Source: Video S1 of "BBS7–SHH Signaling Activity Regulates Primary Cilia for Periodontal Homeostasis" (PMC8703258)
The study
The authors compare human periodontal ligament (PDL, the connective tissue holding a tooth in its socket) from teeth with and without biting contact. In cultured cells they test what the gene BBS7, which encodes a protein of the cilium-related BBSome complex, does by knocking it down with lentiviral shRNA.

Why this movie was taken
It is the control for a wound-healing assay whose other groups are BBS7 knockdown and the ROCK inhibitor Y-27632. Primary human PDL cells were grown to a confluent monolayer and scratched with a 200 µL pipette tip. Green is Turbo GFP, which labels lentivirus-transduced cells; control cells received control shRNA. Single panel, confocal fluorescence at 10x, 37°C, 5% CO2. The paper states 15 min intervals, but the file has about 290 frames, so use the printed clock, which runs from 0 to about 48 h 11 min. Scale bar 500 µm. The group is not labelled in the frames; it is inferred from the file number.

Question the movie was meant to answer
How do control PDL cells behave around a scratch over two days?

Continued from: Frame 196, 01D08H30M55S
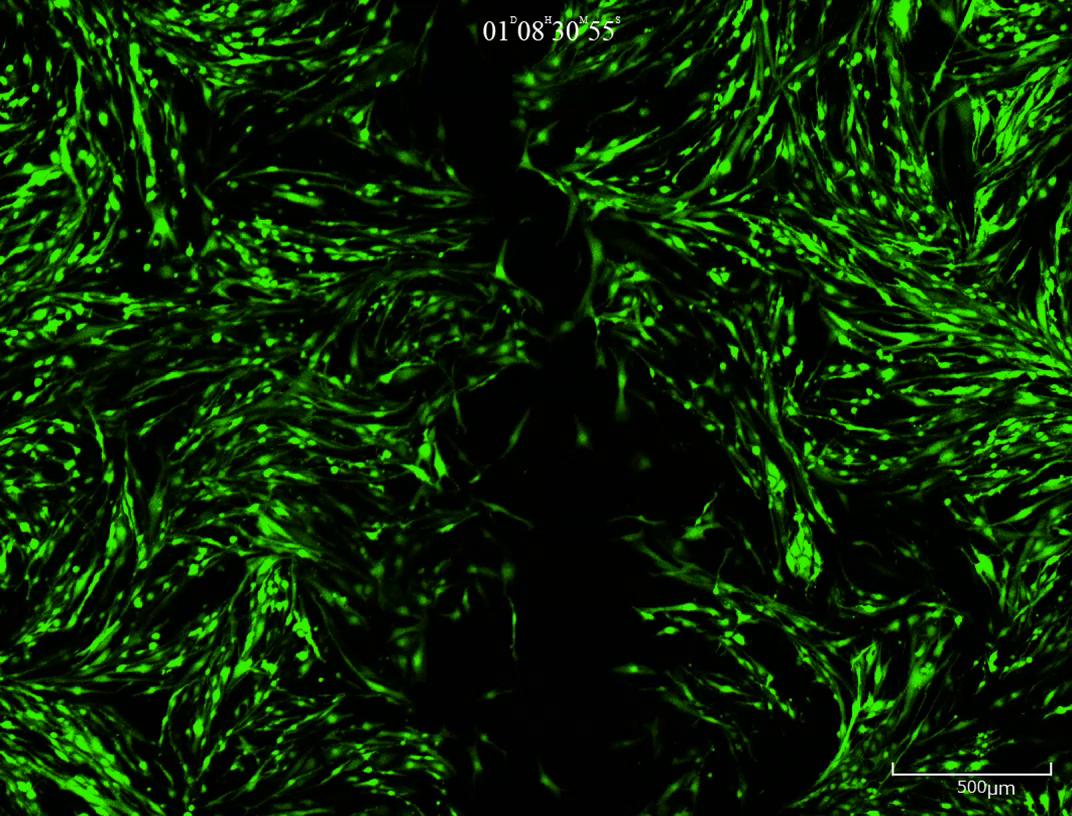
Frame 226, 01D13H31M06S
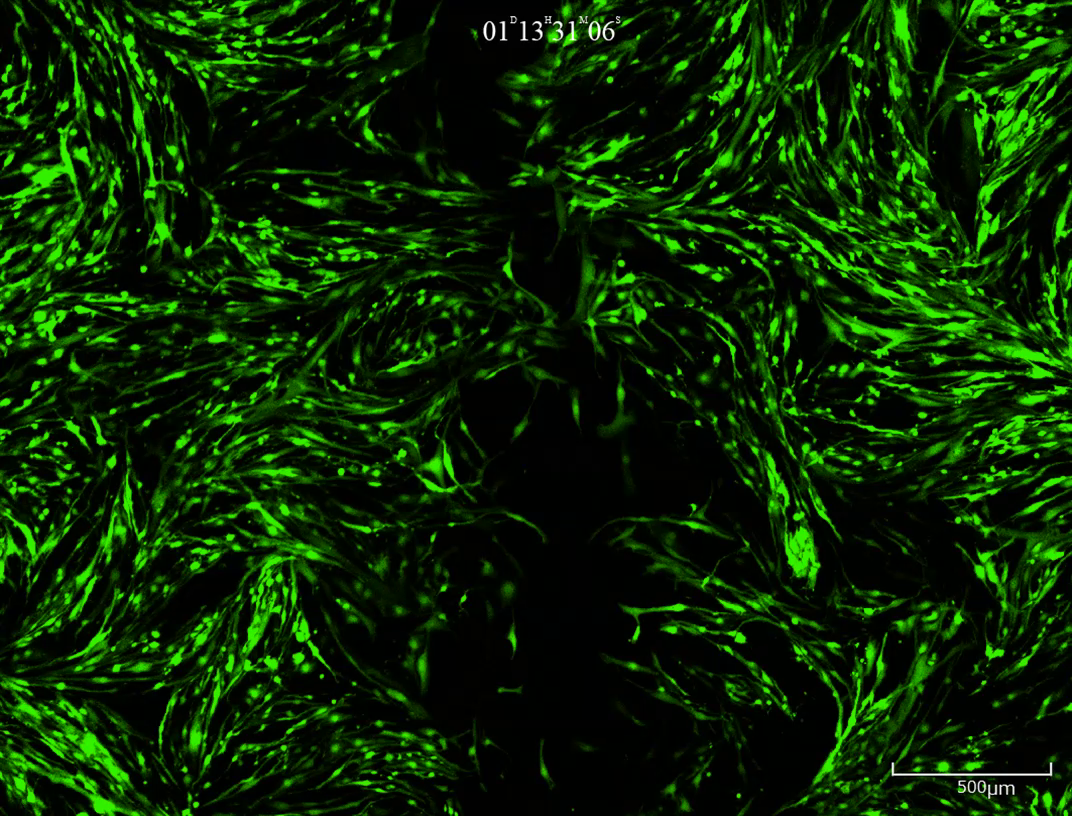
The PDL fibroblasts are beginning to reconnect the sheet: at the wedge, tips from opposite margins now meet or nearly meet, and below it thin processes span the gap. This supports the earlier prediction that bridging would begin there. The cell that had linked the two sides rounds up by about 33 h, forms two bodies by 34 h 10 min, and these elongate within the next hour, one toward the cells above and one across the wound. This probable division opens the first link and partly explains why the wedge's leading cells, previously angled along the wound, now lie across it. A pocket of open space roughly 170 by 370 µm is left between the bridges. GFP cannot show whether junctions have formed.

The arc-shaped cell beside the pocket keeps roughly its length but straightens and broadens, so it is becoming less bowed rather than visibly letting go. The dim cell above it is a separate cell that trails down from the wedge tip.

Average gap falls from about 485 to 425 µm, near 6 µm per hour per margin. Farther down, two facing cells halve their separation with long, curved processes to about 145 µm, while neighbouring margins move little. Streams behind the front persist.

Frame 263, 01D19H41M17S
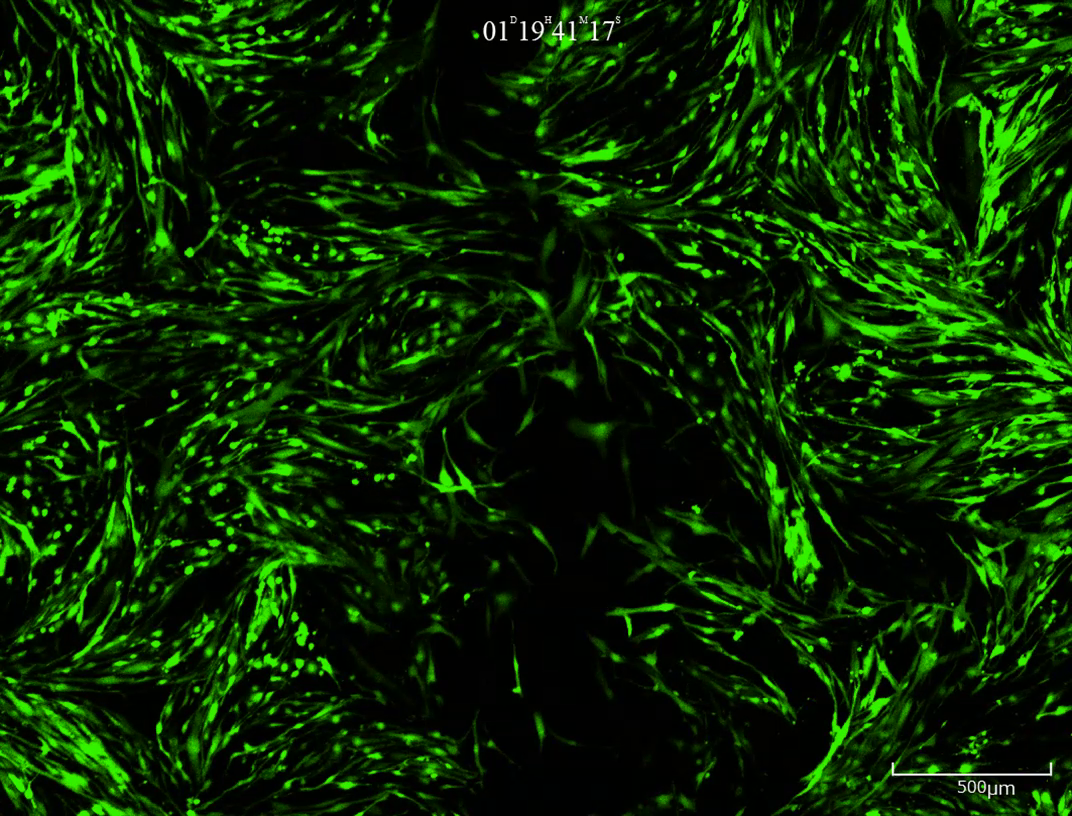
The PDL fibroblasts are thickening the first bridges into a broader crossing, but the pocket enclosed between them is reshaped more than filled: its label-free area shrinks only by about a tenth to a sixth. The long cells on its two sides swing together at their lower ends, so the pocket closes a little from that corner, while thin cells from one margin poke in separately and a dim cell from the wedge moves into its middle. No smooth rim draws in, so individual crawling explains the change better than a contracting actin ring. Untransduced cells could fill what looks empty.

Below the crossing, closure remains slow, with the average gap falling only from about 425 to 390 µm. The two facing cells have not bridged. One shortens from about 300 to 175 µm and turns along the wound, fitting withdrawal of its trailing end and a change of direction. Nearby, an isolated broad cell spreads further without joining either front.

Behind the front the streams hold their arrangement, but more rounded bodies appear in one side of the sheet. They could be dividing, dying or loosely attached cells, and a focus shift may contribute, so they are not clear evidence of proliferation.

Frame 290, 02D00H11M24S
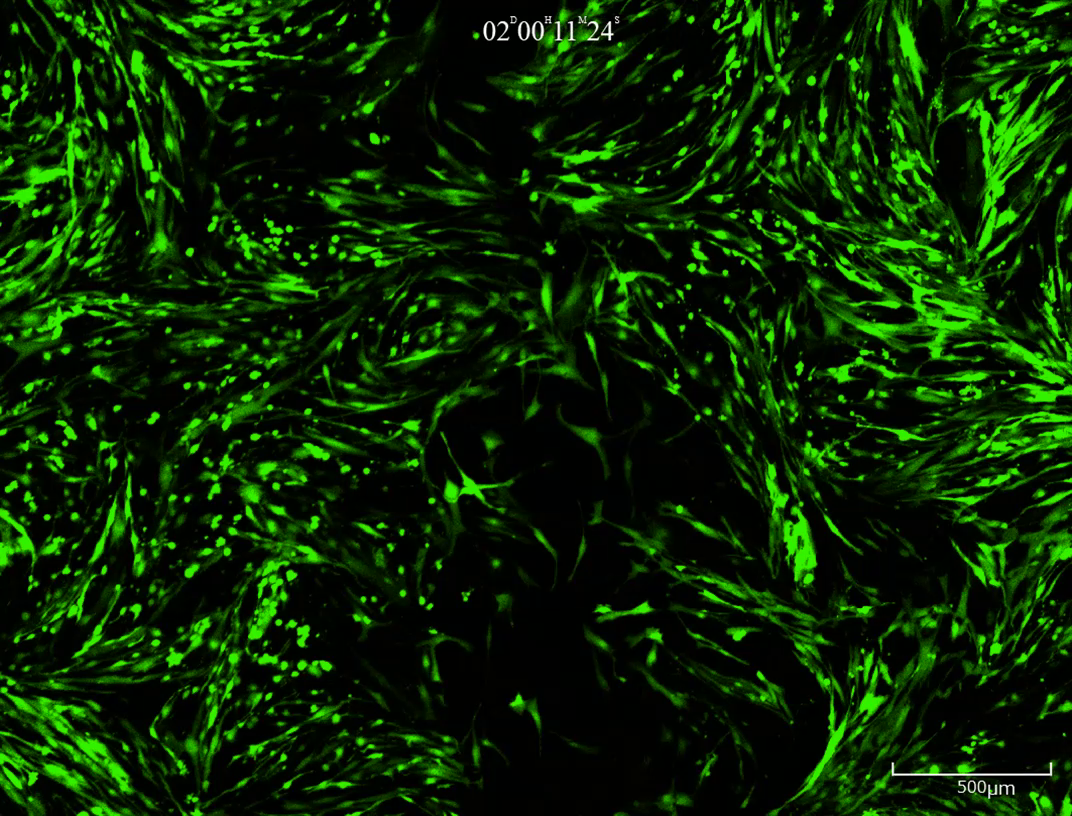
The PDL fibroblasts have linked the sheet at the upper crossing, which still encloses a hole about 300 µm long, but leave the lower wound open, with sheet edges still roughly 400 to 650 µm apart as the two-day recording nears its end. There the margins hardly move and single cells explore the space. The broad isolated cell extends long processes, probably re-polarising, and a spindle cell shortens into a compact body, which could be retraction or early division. Two facing cells bring their tips within about 50 µm without visibly joining.

In the crossing, the dim cell that had entered the pocket rounds up within about 40 minutes, stays round for some three hours, then turns irregular, leaving its space open again; a second dim cell nearby rounds up at about 47 h 30 min. Earlier divisions resolved into two bodies within an hour or two, so stalled mitosis or death is likelier for the first. Many cells in one side of the sheet are also round, and several clusters persist for hours, weakening the division reading. Crowding, detachment or light stress are possible causes; focus drift could exaggerate this. Control cells thus close the wound by migrating from both sides, but incompletely.

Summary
PDL fibroblasts repopulate an injury by crawling into free space while partly holding on to their neighbours. In other fibroblasts, Rac-driven protrusion and ROCK-dependent contraction take part, though ROCK inhibition sped scratch closure in PDL stem cells (PMC5661246); Turbo GFP here reports only cell shape and position. Both margins advanced within the first 6 h, and the gap shrank from about 1,060 µm to 800 µm by 14 h 40 min and 600 µm by 25 h, about 9 µm per hour per margin. The initially straight edges became fringed as cells extended tips and some broke away. Leading cells repeatedly rounded up, split and respread at the front, at least eight times by 35 h, so division adds cells there while migration moves the front. A first contact between cells from opposite sides formed at the wedge around 31 h 30 min, was remodelled when that cell itself divided, and was re-established around 37 h 30 min. The pocket enclosed by the bridges stayed mostly open. Average closure after 25 h was roughly half as fast. By 48 h the upper crossing was linked, about 370 µm of average gap remained, and the lower wound was open.

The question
Control PDL cells migrate in from both sides with little delay, mostly as connected fronts, and close the scratch only partly in two days. The movie answers this descriptive question fairly clearly: 0 h and 14 h 40 min show early two-sided advance, 25 h and 32 h 30 min show uneven closure, and 48 h 11 min shows the linked crossing beside open wound. It answers only partly how they do it, because untransduced cells, adhesions and force are unseen, and proliferation was neither blocked nor fully counted. Measured the same way, the single shBBS7 field goes from about 1,150 to 770 µm and the single Y-27632 field from 830 to 245 µm in two days. One field per group, with different starting widths and densities, cannot establish what BBS7 or ROCK contributes; that needs replicates.

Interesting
The wound bridges where streams converge on it, but starting alignment is a weak guide. Stretches whose cells first pointed into the wound moved somewhat farther in the first 11 h, yet this relation disappears by 25 h, so later closure may depend more on cell supply and chance leaders. Confidence is moderate for one field. Scratching sheets on grooved substrates, across or along the alignment, would test it.

A compact, bright cluster builds up from a few cells at the end of one stream well behind the wound, from about 14 h 40 min to 48 h. Cells may pile up where alignment breaks, as reported at topological defects in neural progenitor cultures. Confidence is low, since a highly transduced clone is possible; mapping orientation and nuclear density in many fields would tell.

Round cells roughly double over the movie, on both sides though more numerous on one. Persistent rounding suggests stress, detachment or death more than division, but focus drift could contribute. I am fairly sure of the rounding, not its cause. Caspase and phospho-histone H3 markers, z-stacks and an unilluminated control would separate these.

